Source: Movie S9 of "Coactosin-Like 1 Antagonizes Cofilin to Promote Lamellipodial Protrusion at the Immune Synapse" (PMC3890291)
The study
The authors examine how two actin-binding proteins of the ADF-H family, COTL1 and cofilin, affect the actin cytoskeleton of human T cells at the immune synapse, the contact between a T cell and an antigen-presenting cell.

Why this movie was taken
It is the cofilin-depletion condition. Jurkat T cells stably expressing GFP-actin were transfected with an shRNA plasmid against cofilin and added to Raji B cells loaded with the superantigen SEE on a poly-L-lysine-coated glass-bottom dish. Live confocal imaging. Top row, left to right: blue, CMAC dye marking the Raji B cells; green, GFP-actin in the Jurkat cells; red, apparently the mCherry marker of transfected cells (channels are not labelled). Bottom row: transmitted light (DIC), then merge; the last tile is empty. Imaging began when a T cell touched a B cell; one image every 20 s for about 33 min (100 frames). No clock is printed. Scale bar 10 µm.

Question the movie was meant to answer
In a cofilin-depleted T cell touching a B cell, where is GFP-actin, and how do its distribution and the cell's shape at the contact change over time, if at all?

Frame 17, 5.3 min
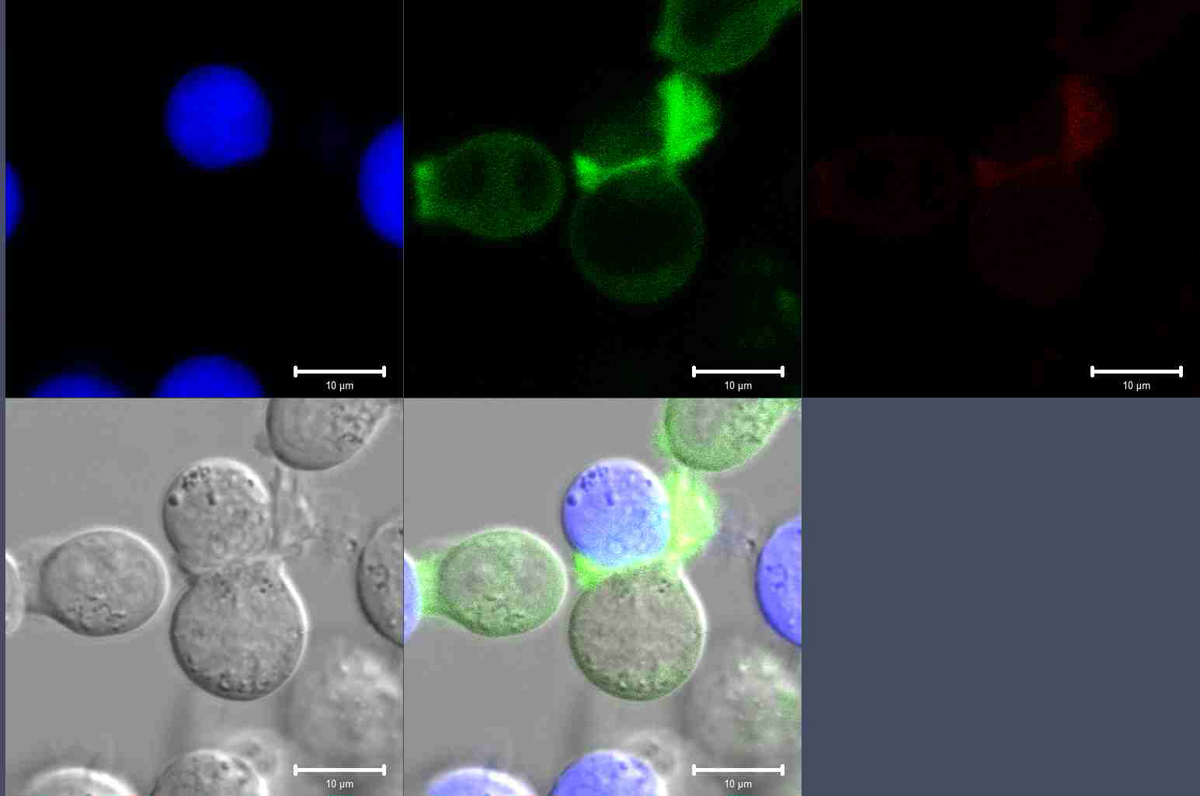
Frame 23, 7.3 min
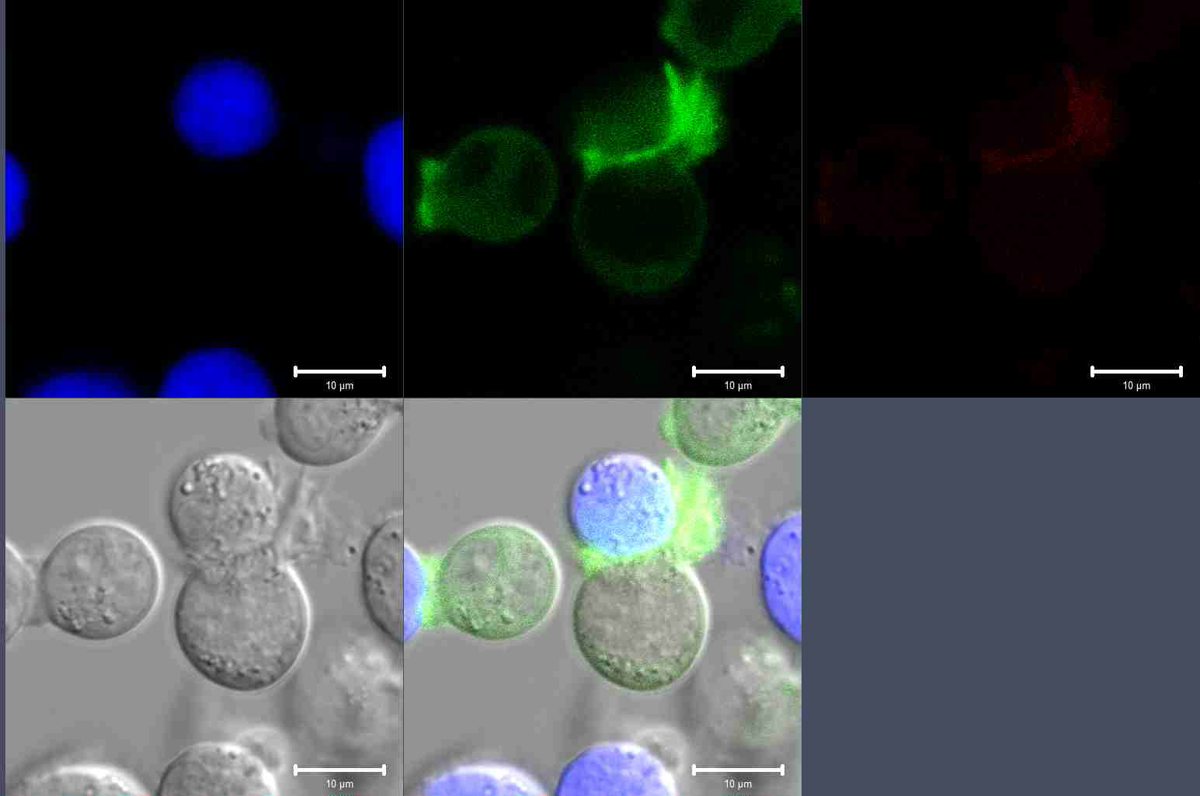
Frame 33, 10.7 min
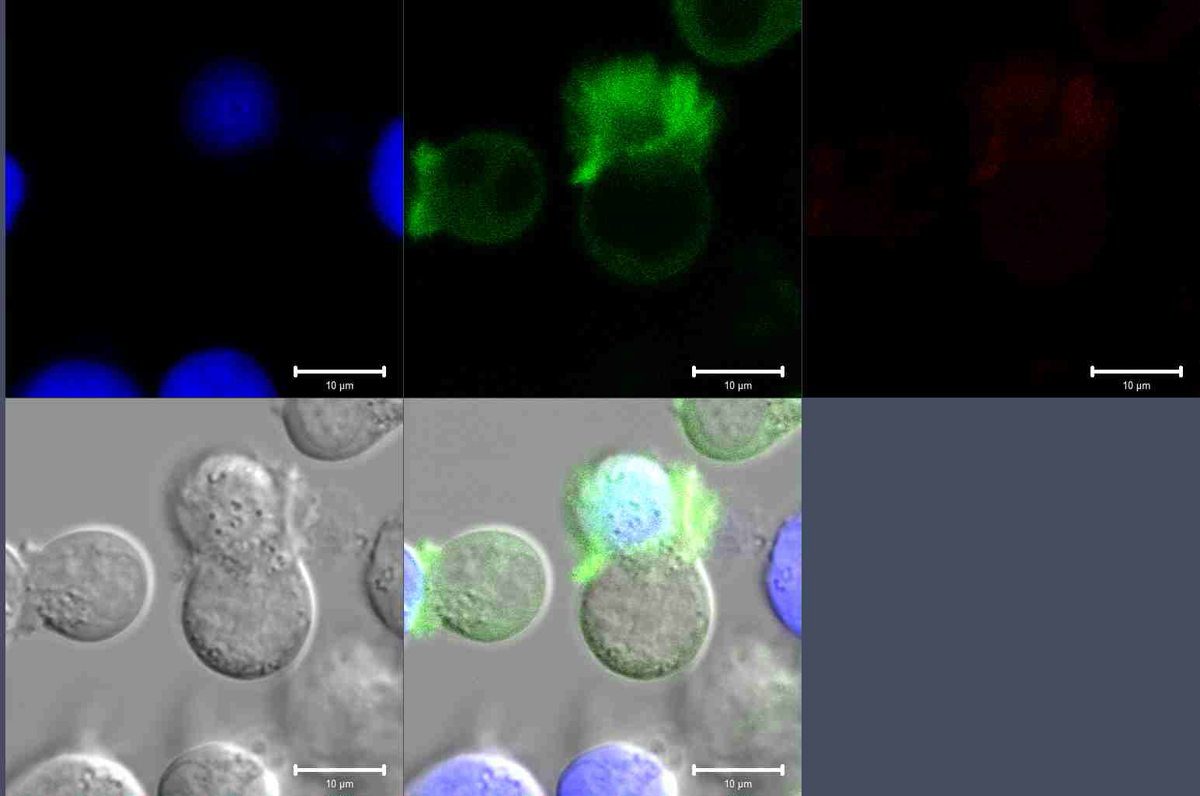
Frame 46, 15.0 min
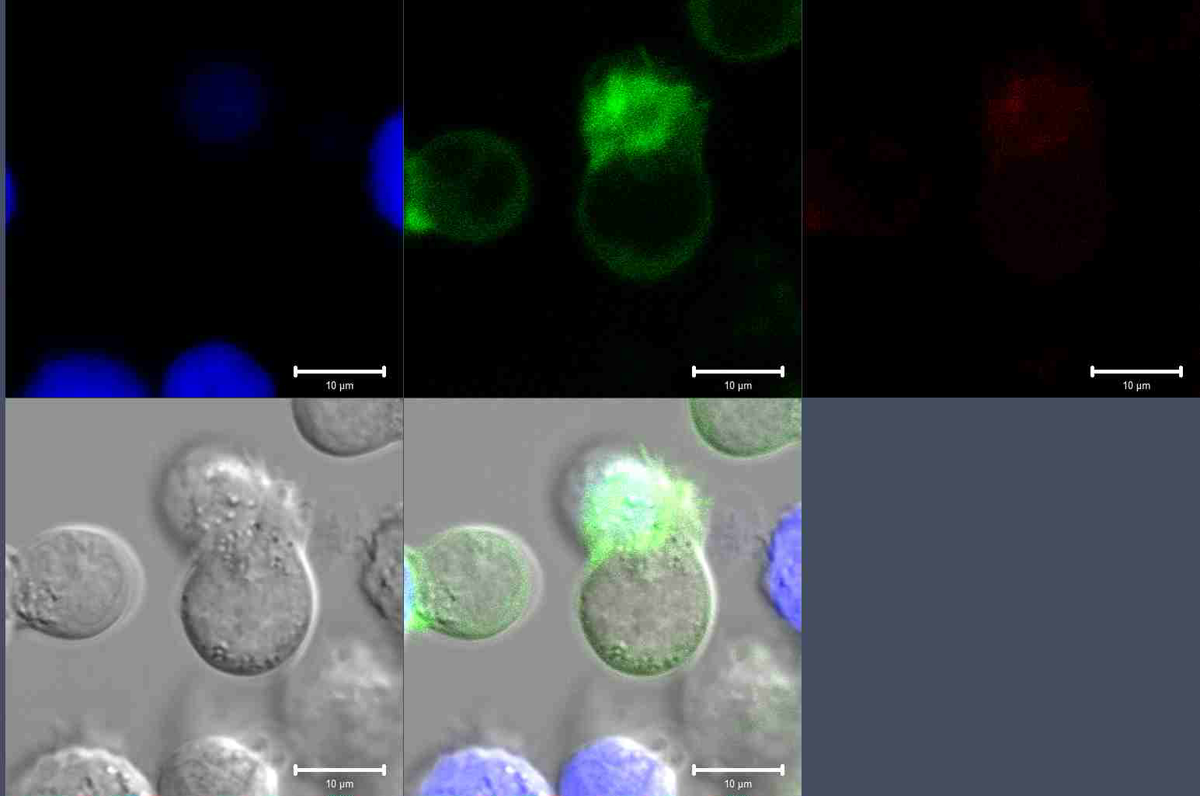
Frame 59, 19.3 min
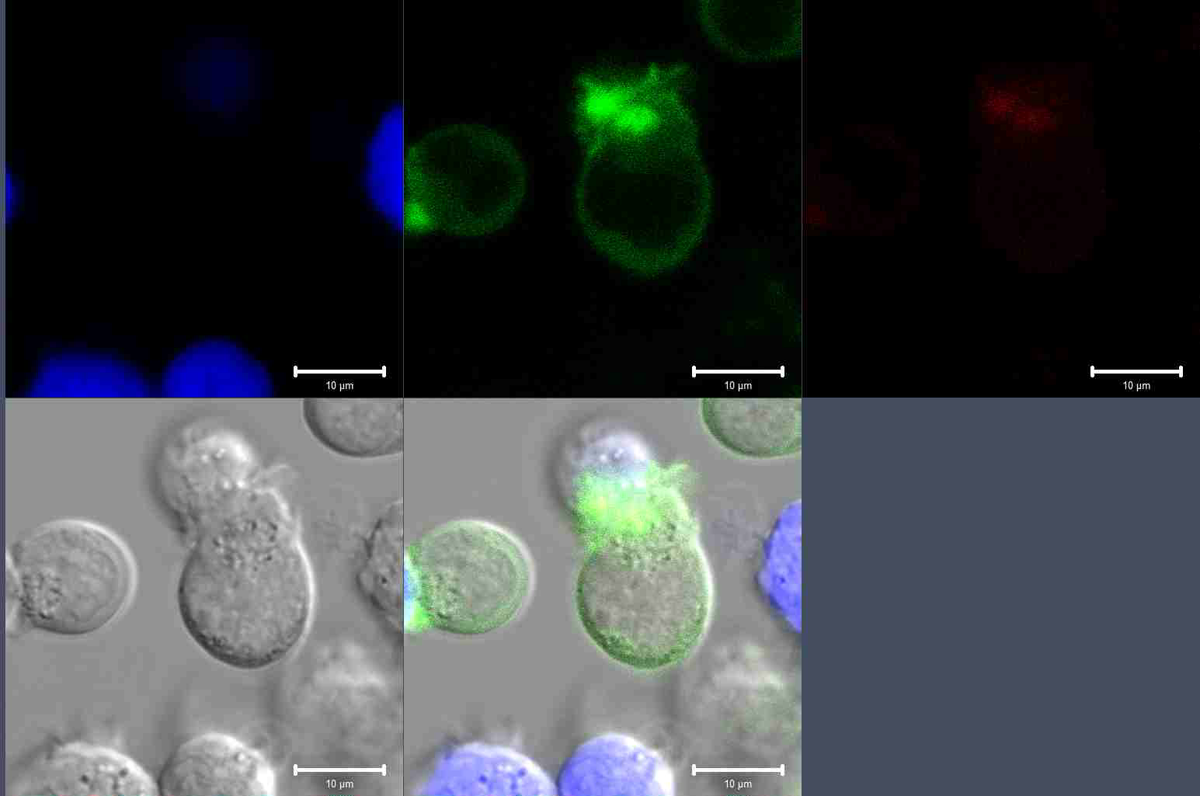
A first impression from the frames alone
An actin-ringed hole opens and closes twice, then collapses into two clumps. Seen: a dim patch with a bright rim appears from about 11.3 min, is clearest near 13 min, nearly closes at 14.3 min, reopens at 15-16 min and is gone by 17 min. Two bright clumps then dominate. Known: mature T-cell synapses can have a peripheral actin ring with an actin-poor centre. Inference: this could be central clearance that forms but cannot be maintained, or an oscillation between clearing and refilling. That would be hidden in fixed samples, which would score cells as cleared or not at random. The pair also appears to tilt at this time, so a fold or changing section remains possible.

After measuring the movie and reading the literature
A hole in actin that holds the partner cell
In one cofilin-depleted T cell, the first dim hole in the contact actin is most likely just the partner B cell slipping out of the single imaged slice, while a second, weaker dim patch three minutes later remains unexplained and does not close again by refilling.

What cannot be settled comes first. This is one cell in one movie in a single plane, with no centrosome, receptor or z-data, so cause is untested for the second event, and a test against my own reading there came out partly negative.

A T cell gripping a B cell may clear actin from the middle of the contact. The first reader saw a hole that opens and closes twice in a cofilin-depleted Jurkat cell. The pixels show two depth maxima: 55 grey levels at 12.7 min, 14 at 14.3, 39 at 15.7, 5.5 at 17.0, above fluctuation.

The two events differ. The first hole is best read as the B cell itself, cut by the plane and ringed by the T cell's actin cup. The dim area shrinks continuously from the full B-cell section as the dye falls from 206 to 63, while other B cells stay bright. The pit holds more B-cell dye than places equally far from the B-cell centre, at the 92nd-98th percentile, and the paper's own Figure 6B shows blue inside the ring at 700-800 s. So 1 of the 2 "openings" is explained by sectioning.

The second is less clear. It coincides with joint movement of the pair: from frame 44 to 52 the B cell, contact and T body shift 6.5-9 px, neighbours under 2 px, by transmitted light alone. That favours a retracting, tilting cup. But three measurements oppose a simple focal cause: dye excess in this pit is small, transmitted-light sharpness does not clearly change, and the dim spot jumped about 17 px by frame 44, before most of the movement. Real local thinning stays possible at about 25%.

It also does not close: the floor stays near 88-98 while the right-hand rim fades from 133 to about 100. The two clumps were already in the rim and merge into a band. Oscillation is therefore not supported.

Repetition is untestable: 0 of 4 other conjugate movies opened show a contact en face. The one control on anti-CD3 glass holds a single ring.

The paper prints the ring without remark and stops at 900 s, before the second minimum. Clearing then refilling is known in killer T cells, and central depletion in Jurkat-Raji contacts. What is left as new is one unexplained dim patch. By-product, in this cell: actin area halves from 10.7 to 22 min, though the text says the protrusion persisted; sectioning may contribute.

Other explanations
R1, second hole: real local thinning of actin (reopened clearance, off-centre). About 25%. For: hole floor really falls 116 to 88 with little blue and no DIC focus change; granules lie near the contact. Against: coincides with pair movement, ends by loss of the right rim rather than refilling, no centrosome or TCR marker.
R2, first hole as genuine clearance: about 12%. For: filling f39-44 is real in pixels (floor 70 to 116, median rim 171 to 164). Against: continuity with the B-cell section and B-cell dye inside it.
R3, oscillation: about 3%. One cell, under two cycles, second does not refill. Control S5 ratio 0.44-0.53 over f8-30, step SD 0.017, then rises past 1 as the cell retracts; S5 is a control on glass, not a cofilin-depleted cell.
R4, noise, bleaching, clipping: about 2%.
Transfection caveat: contact red is largely bleed-through (r 0.91-0.94), but target-body red/green (0.29-0.54) exceeds the neighbour's (0.12-0.20), so the cell is probably weakly mCherry-positive.

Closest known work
Nearest opened: PMC4448150: CTL synapses clear cortical actin in about 1-2 min and recover it by 15 min. Same: clearing then refilling. Different: CTLs, 4D/TIRF with markers, no cofilin depletion; no reopening in passages read.
PMC11527432 (opened): Jurkat with CMAC-labelled SEE-pulsed Raji, en face reconstruction, central F-actin depletion requiring FMNL1; synapses I read were fixed; no cofilin test in passages read.
PMC7890359 (opened): review, reversible clearance.
PMC12936205 (opened): actin waves in primary T cells, missing in Jurkat.
PMC6898998 (opened): edge undulations about 0.1 Hz in primary cells, stable in Jurkat.
PMC5559056: not in the open collection.
PMC3890291: source, opened.
Left as new: only the unexplained second dim patch in one cell; not enough to claim a phenomenon.

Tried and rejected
Bleaching, duplicate frames and saturation: rejected. Focus bounce at the second minimum: looked for in CMAC and DIC sharpness, not found, which counts against a simple focal explanation there. B cell dye as the cause of the second hole: tested, not shown. Frame-shift test gave all zeros and may be locked by compression. DIC flow is noisy (left T cell and bottom B drift 6-10 px by f60; B-cell steps vary by 1-5 px before f38), so only the f44-52 contrast with neighbours is used. CMAC centroid is limited by compression blocks. Pit detector on S1, S2, S3, S10: mainly T-cell body/nucleus plus small pits not inspected singly; uninformative for side-on contacts.

